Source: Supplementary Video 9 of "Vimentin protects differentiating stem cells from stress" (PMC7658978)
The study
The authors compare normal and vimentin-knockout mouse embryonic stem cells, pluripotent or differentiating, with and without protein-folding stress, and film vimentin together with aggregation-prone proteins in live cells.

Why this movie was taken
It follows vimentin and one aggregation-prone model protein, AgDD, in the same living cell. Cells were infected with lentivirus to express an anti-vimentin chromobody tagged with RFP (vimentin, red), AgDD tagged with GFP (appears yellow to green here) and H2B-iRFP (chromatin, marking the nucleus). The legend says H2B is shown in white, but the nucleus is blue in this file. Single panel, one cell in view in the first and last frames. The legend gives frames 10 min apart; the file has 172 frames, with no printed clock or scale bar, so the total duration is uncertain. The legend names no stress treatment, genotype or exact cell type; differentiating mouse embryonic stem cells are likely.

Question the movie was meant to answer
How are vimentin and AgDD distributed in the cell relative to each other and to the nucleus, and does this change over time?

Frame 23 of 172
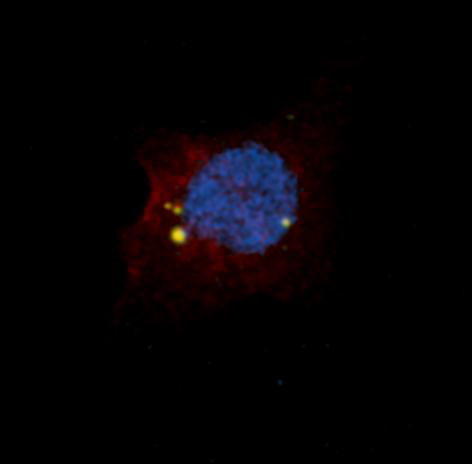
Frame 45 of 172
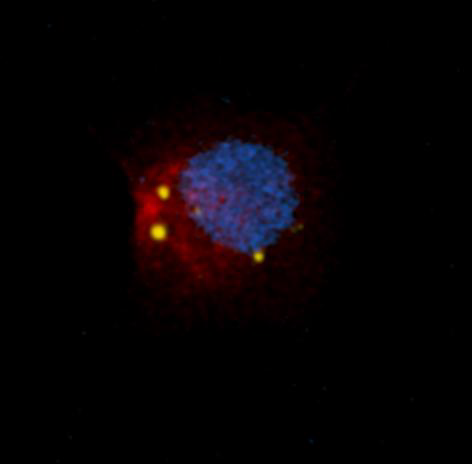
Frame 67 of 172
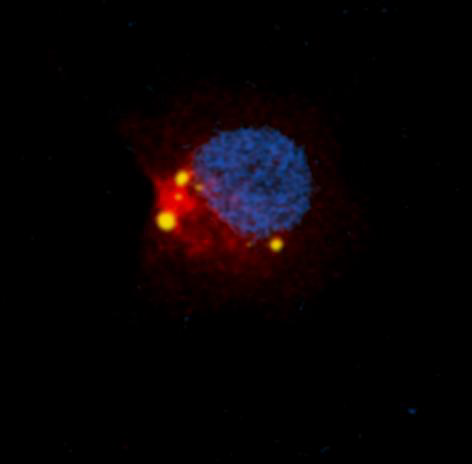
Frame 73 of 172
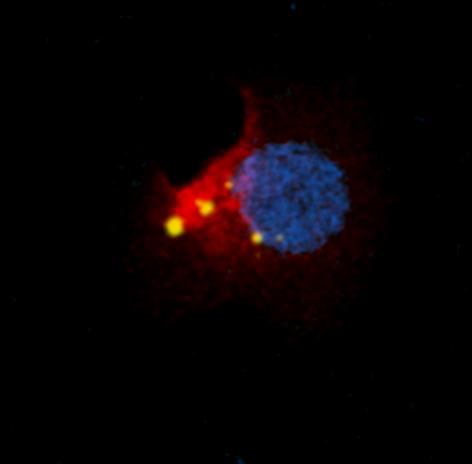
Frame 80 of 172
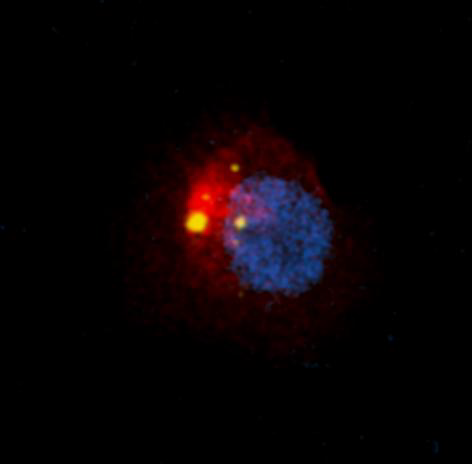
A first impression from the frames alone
Apparent AgDD mergers last only outside the dense vimentin bed; contacts inside it keep reversing. Seen: two small foci become one around frame 24, before a vimentin bed exists, and are not clearly resolved as two afterwards. The tiny companion of the lone focus is last distinct around frames 123-125, outside the dense bed, and no separate companion is seen through frame 172. Inside or at the border of the bed, the main pair forms one outline around frames 79, 121 and 131 but parts each time, and small foci repeatedly dock and leave. Inference: dense vimentin may act as a spacer that blocks coalescence, so a cage could keep aggregates apart as well as collect them. Alternatives: only small or young AgDD particles can coalesce, aggregates harden with age, or the apparent mergers are unresolved docking or overlap in depth. Size, age and place vary together here, and there are only two candidate mergers.

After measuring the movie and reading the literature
Protein clumps touch and part with little vimentin
In one filmed cell, clumps of a misfolding protein touched and then parted in 4 of 6 contacts away from the dense vimentin patch, as well as in all 3 checked inside it, so the film does not show that vimentin keeps clumps apart.

The tests that would decide whether vimentin blocks coalescence (3D contact scoring, FRAP, AgDD in knockout cells) cannot be run on these files. What can be tested is the claimed contrast between places, and it came out against the claim.

The first reader's individual events are real. Two small foci become one outline at frame 24. The tiny companion of the lone focus is last apart at 122 and is a bump at 123-124. The large pair makes one outline near 79, 121 and 131 and parts in 3 of 3 cases.

But reversal is common away from the bed too. The two small foci had already touched and parted twice, at frames 7-9 and 16-19, with local vimentin signal 26-40. The lone focus and its companion touched at 103 and parted by 105, then touched at 109-121 and parted at 122, with signal 57-86 against 107-239 around the large focus. So 4 of 6 scored contacts outside or at the edge reversed, against 3 of 3 named ones inside. The second candidate joining also happens as the lone focus reaches the edge of the bed.

Whether the joinings are mergers is undecided. The focus formed at 24 is more elongated than the intensity-matched lone focus in two of three classes (1.089 v 1.049; 1.113 v 1.051), but not in the earliest (1.069 v 1.060, p=0.55). Its long axis is persistent (0.40), but so is that of the round lone focus after 125 (0.56), so this does not identify a stuck pair. The lone focus rounds after 125, from 1.076 to 1.036, which favours absorption of its companion. Some contacts are overlap: the smaller body is right of the larger at 77 and left at 82.

Only one of five other movies opened has countable foci. In that vimentin-knockout cell, with synphilin and viewed every fourth frame, some foci seem to join and others part. The other four are uninformative in the sheets viewed.

The paper reports recruitment to a vimentin mesh and larger synphilin aggregates in knockout cells; no returned passage scores contacts. AgDD is known to coalesce into larger aggregates with time.

Seen, in one cell: foci touch and part in low and in high vimentin. Also seen, and in the first reader's favour: no lasting loss was noticed inside the bed. Untested: the cause. With two uncertain joinings and with size, age and place changing together, the spacer idea is not supported.

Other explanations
Rivals overlap, so figures do not sum to 100.
1. Dense vimentin as spacer that blocks coalescence: about 5%. For: 0 lasting joinings noticed inside against 2 candidates outside or at the edge. Against: 4 of 6 contacts outside reversed; place is confounded with size and time.
2. Size or age decides (only small or young foci join): about 15%. For: both candidates involve a small partner. Against: the 7-8 and 16-18 contacts of small, early foci reversed; two small foci in the bed remain visible to 172.
3. Overlap in depth or display alone explains the in-bed contacts: about 25%. For: B switches sides of A; no z in the file. Against: long side-by-side docking, s2 with B from about 154 to 172.
4. True coalescence at 24 and/or 125: about 30% for at least one. For: B's mean intensity at 24-30 (15.3k) is near the sum of two spots of 5.7-7.8k, C rounds after 125, B is no more elongated than C in the earliest class. Against: later excess elongation of B; intensity is conserved by docking too. This does not by itself favour a vimentin role.
5. The companion at 125 left focus or dissolved: cannot be excluded.

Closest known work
Nearest opened: PMC11648907 (passages): agDD-GFP structures 'coalesce into much larger aggregates over time', about 500 nm early, 1-2 um at 6 h, amorphous by cryo-ET. Same protein system, so joining of foci is expected; no vimentin passage was returned and no contact tracking seen.
PMC7658978 (source, opened by passages): same movie; recruitment to the cage, larger aggregates in knockout; contacts not scored.
Not opened, abstract openings only: PMC6322900 (polyglutamine clusters, diffusion and dynamic interactions), PMC3938729 (vimentin-perilipin cortex on lipid droplets), PMC1090566 (cohesive aggregates imaged live).
What is left as new: only a descriptive contact count in one cell, with no established vimentin effect.

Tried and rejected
Intensity conservation as a test of coalescence: rejected, docking conserves it too and large foci are display-compressed. Axis persistence as proof of a pair: rejected, round C after 125 has higher persistence than B (0.56 v 0.40). Axis ratio as proof: only suggestive; no excess in the earliest class, and the scaled single spot already gives 1.07 in the simulation (1.107 at 2 px, 1.19 at 3 px). Vimentin under foci: unreadable, GFP is drawn into red; the local values are medians of a ring with foci and nucleus masked. Automated counts in video 4 stay near 10-15 from frame 37 to 139 and cannot identify single mergers; that movie was viewed only every 4th frame.

